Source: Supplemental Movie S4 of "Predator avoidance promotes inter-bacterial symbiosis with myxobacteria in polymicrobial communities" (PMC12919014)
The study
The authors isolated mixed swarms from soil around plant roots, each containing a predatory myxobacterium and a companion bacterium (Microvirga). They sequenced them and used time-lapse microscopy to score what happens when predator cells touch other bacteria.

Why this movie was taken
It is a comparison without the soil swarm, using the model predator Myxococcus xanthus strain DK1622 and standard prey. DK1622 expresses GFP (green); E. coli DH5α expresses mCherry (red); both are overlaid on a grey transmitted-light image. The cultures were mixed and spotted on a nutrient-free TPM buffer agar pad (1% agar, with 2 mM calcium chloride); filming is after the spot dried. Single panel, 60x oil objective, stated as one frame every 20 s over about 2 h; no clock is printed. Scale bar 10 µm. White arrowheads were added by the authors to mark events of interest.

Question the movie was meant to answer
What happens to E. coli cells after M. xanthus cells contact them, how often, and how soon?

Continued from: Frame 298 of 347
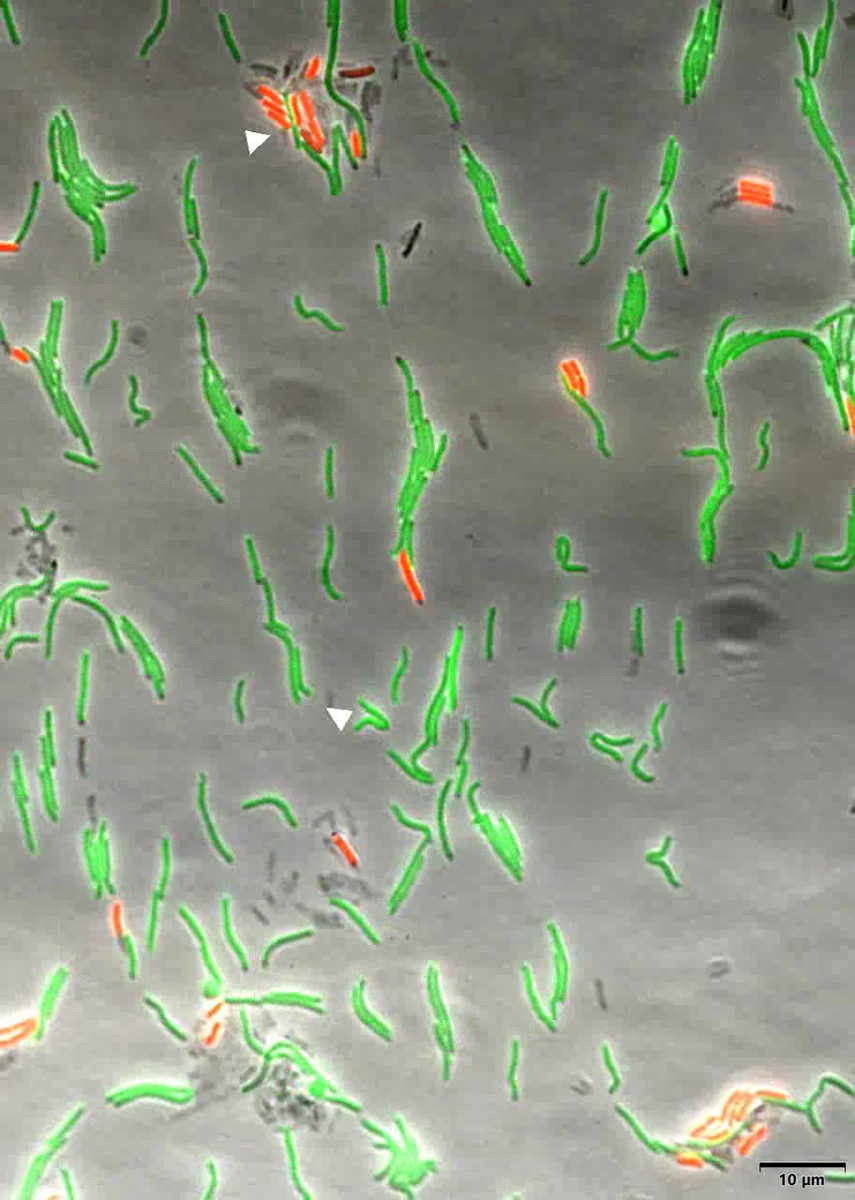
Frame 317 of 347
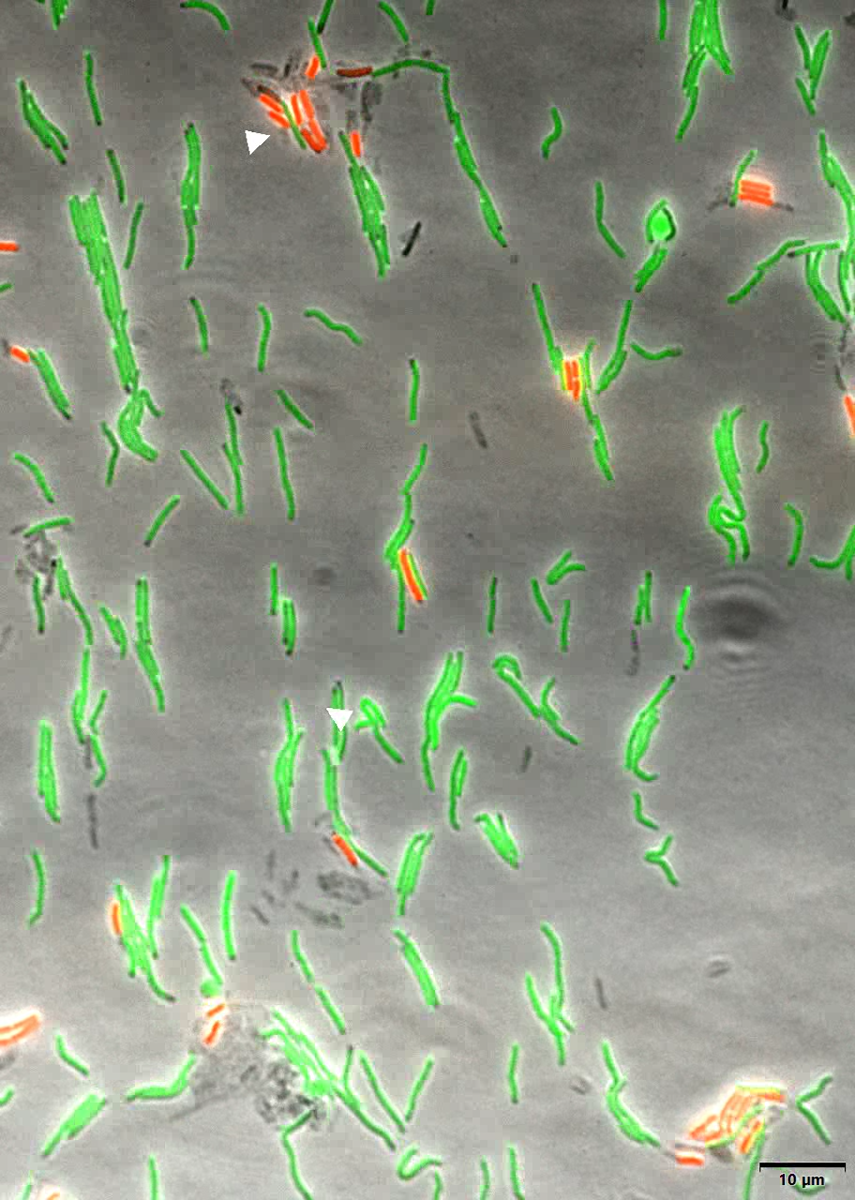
Contact again fails to kill most of the prey under attack, over a little more than six minutes. The central resistant *E. coli* cell is flanked for about two minutes, stands bare for at least two more, then is flanked anew, always mCherry-positive. At the isolated pair, predators keep replacing one another and finally line both sides, yet neither cell leaks. Because these prey survive so many different predators, their own resistance looks somewhat more likely than bad luck in each contact, though neither is proven.

The exception is an outer cell of the upper microcolony, which loses most of its mCherry in one 20 s step about 40 s before the end. A predator's pole had been at its end until about 40 s earlier, so leakage can follow a contact that has just ended. At the right edge, the departing predator arch exposes grey rods beside a bright cell, supporting the earlier suspected kill there.

The bulging *M. xanthus* cell near the upper right draws in its remaining rod-shaped end and rounds up within about three minutes, keeping its GFP, with a short dark curved body against its flank. Probably its wall has failed while its membrane holds; sporulation normally takes much longer.

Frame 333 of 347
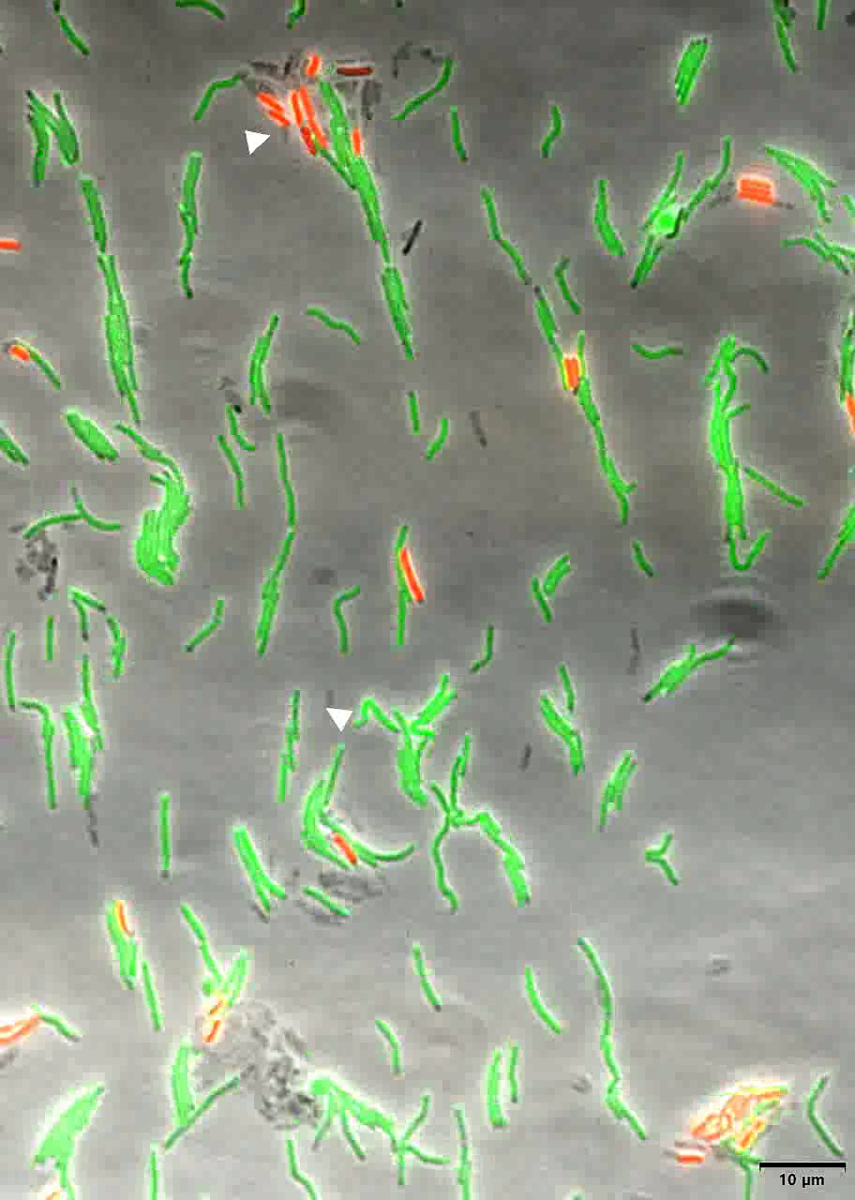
Killing resumes at the isolated prey pair, long one of the survivors. Predators have lain against it almost without a break for about 25 minutes, after intermittent visits since early in the second half of the movie, and about five minutes into this interval the lower end of one of its two rods loses its mCherry in one 20 s step. The upper part of that rod and the whole of its neighbour stay bright, so this rod too was probably already divided by a septum. Its long survival therefore does not require true resistance: a rare effective contact may simply have arrived late.

The central resistant *E. coli* cell is contacted almost throughout, as *M. xanthus* cells slide along it and drop away, and it keeps its mCherry. A stream wedges back into the upper microcolony, and a group curls around the lower microcolony's last cell, again without evident leakage. Easily killed prey are mostly gone, so survivors are increasingly a selected set.

The marked central corpse, uncovered again, is now a faint grey rod well over 100 minutes after it lost its mCherry, so its envelope outlasts its cytoplasm enormously.

The swollen predator stays rounded and GFP-positive while neighbours press against it, so its membrane has not burst.

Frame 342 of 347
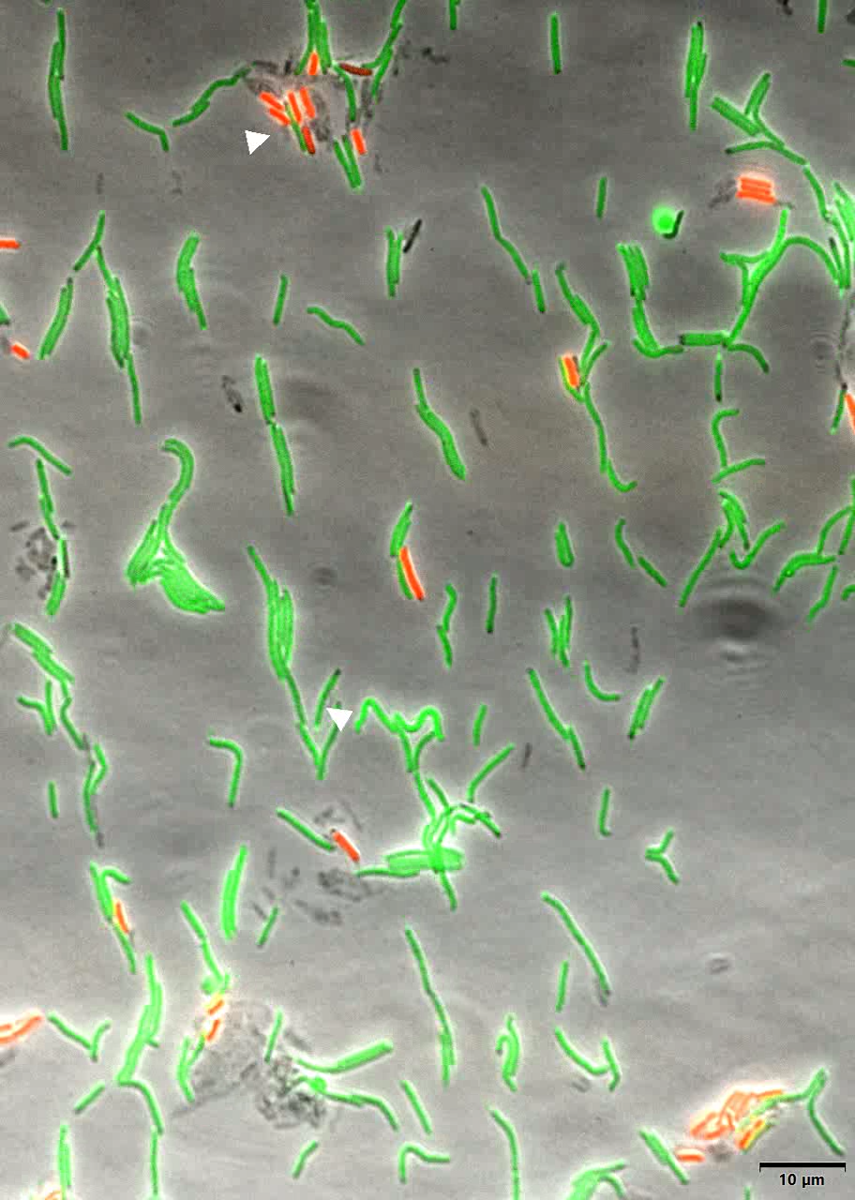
Two more kills fall within these three minutes. In the upper microcolony, a prey cell on the inner side of the core loses its mCherry in one 20 s step about a minute in, just as the predators wedged beside it slide past, and it is exposed as a grey rod when they leave. At the isolated pair, the surviving upper part of the half-killed rod goes grey about 20 s before the end, a little over three minutes after its lower part, with predators along that side. Its neighbour, also flanked, stays bright. The two-step loss again fits a closed septum, and the contrast between touching neighbours again points to local damage.

Other contacts fail. The group curled around the lower microcolony's last *E. coli* cell slides to one end and then away, exposing the prey intact among grey corpses, and a new *M. xanthus* cell reaches it within about a minute. The central resistant cell also survives almost constant flank contact.

The swollen predator is left behind by its neighbours, still round and GFP-positive, with the short dark body against it. That body may be leftover envelope or a neighbour that lost GFP. The cell's motility is probably lost although its membrane holds.

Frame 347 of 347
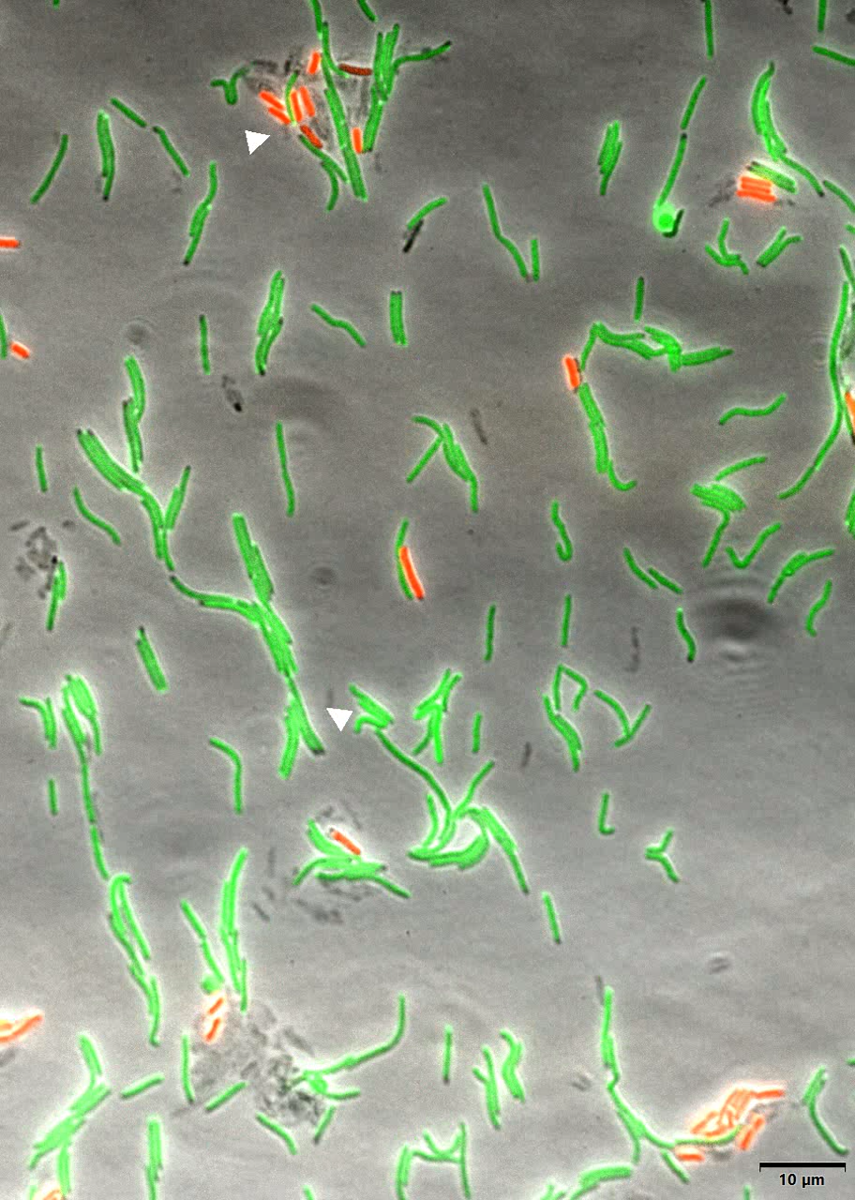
The predators score one last kill as filming ends. The surviving half of the half-killed *E. coli* cell on the left keeps its mCherry with *M. xanthus* along its side, then loses the signal within one 20 s step about a minute before the end; a grey rod shows between the predators before they cover it, so this is leakage and not masking. This half outlived its sister by about 24 minutes, again fitting a closed septum.

Other contacts still fail: the central cell, the remaining rod of the isolated pair and the lower microcolony's last cell stay mCherry-positive, the last as predators gather around it anew. Beside the surviving rod of the pair, its killed neighbour lies as a grey corpse, now uncovered.

Overall, contact usually precedes a sudden leak completed within one or two 20 s steps, but the wait ranges from about 80 s to longer than the movie. Killing is local, a single motionless predator pole can do it, and corpses outlast their cytoplasm. What separates survivors from victims, resistance or a late effective contact, remains unresolved, but survival for many minutes is clearly no guarantee.

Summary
*Myxococcus xanthus* killed *E. coli* mainly by touch, one envelope at a time. A killed cell lost its cytoplasmic mCherry within one or two 20 s steps but kept its rod shape, so the membrane was breached while much of the wall held. In other work, a Tad-like (Kil) pilus at the contact kills, and needle-less type III-like machinery is needed for lysis (PMC12075869); these proteins are not labelled here.

The first marked prey leaked within 20 s of filming, and its grey corpse was still faintly visible over 110 min later. Over the first 57 min, predator packs broke into streams and single cells, and the upper microcolony lost most of its prey. By about 60 min the lower microcolony was down to one cell. From 77 to 90 min, three segments of one filament died separately. Killing then slowed but did not stop: the lower-right microcolony lost cells at about 97 min, the upper one at about 105 and 112 min, and one rod of the long-surviving isolated pair died in two steps at about 110 and 113 min. At the end (about 115 min), the central cell, the pair's other rod, the lower microcolony's last cell and several microcolony cells survived. Predators often left corpses early, so feeding was not shown directly.

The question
The movie answers this partly. What happens is clear: contacted prey abruptly lose mCherry (frames 7, 151, 233, 246, 344). How soon varies: about 80 s for the first filament segment and for an upper-microcolony cell touched by one predator pole, about 4 min for the second segment and for a lone rod, nearly an hour after first touch for the pair, and longer than the movie for the central cell. The marked prey gives no wait, because its contact began before filming. How often is only roughly answered: most prey in the upper and lower microcolonies die, yet many single contacts do nothing. In other work about a quarter of contacts led to lysis (PMC8460266). One lone prey leaked with no predator seen within about 1.5 µm (frame 42), so not every loss can be tied to a visible touch. Crowding, overlap and prey already grey at the start prevent a reliable rate.

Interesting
1. Some prey grew on nutrient-free agar. The left filament lengthened from roughly 10 to 16 µm before contact (frames 1–231), and other untouched cells also elongated. In the authors' *E. coli* movie with the soil swarm, untouched clusters changed little in area. By contrast, the central survivor stayed near 6.6 µm once under contact and the lower microcolony's last cell near 4.4 µm. Food carried over or leaked from killed neighbours may explain the growth, and sublethal damage the arrest. I am fairly confident of the lengths, not of the causes. Test: washed prey alone, with and without lysate.

2. Neighbouring compartments died separately, in one cell about 24 min apart. Closed septa probably confine the leak. I am fairly confident. Test: a membrane dye, or FRAP of mCherry across the division site before contact.

3. Predators were damaged too. One *M. xanthus* cell lost its GFP in a single step and stayed as a dark rod (frame 178), and another bulged and rounded up within a few minutes (frames 296–307). Neighbour attack, prey products or imaging stress could be responsible. I am confident of the events, not the cause. Test: image predators without prey under the same light.

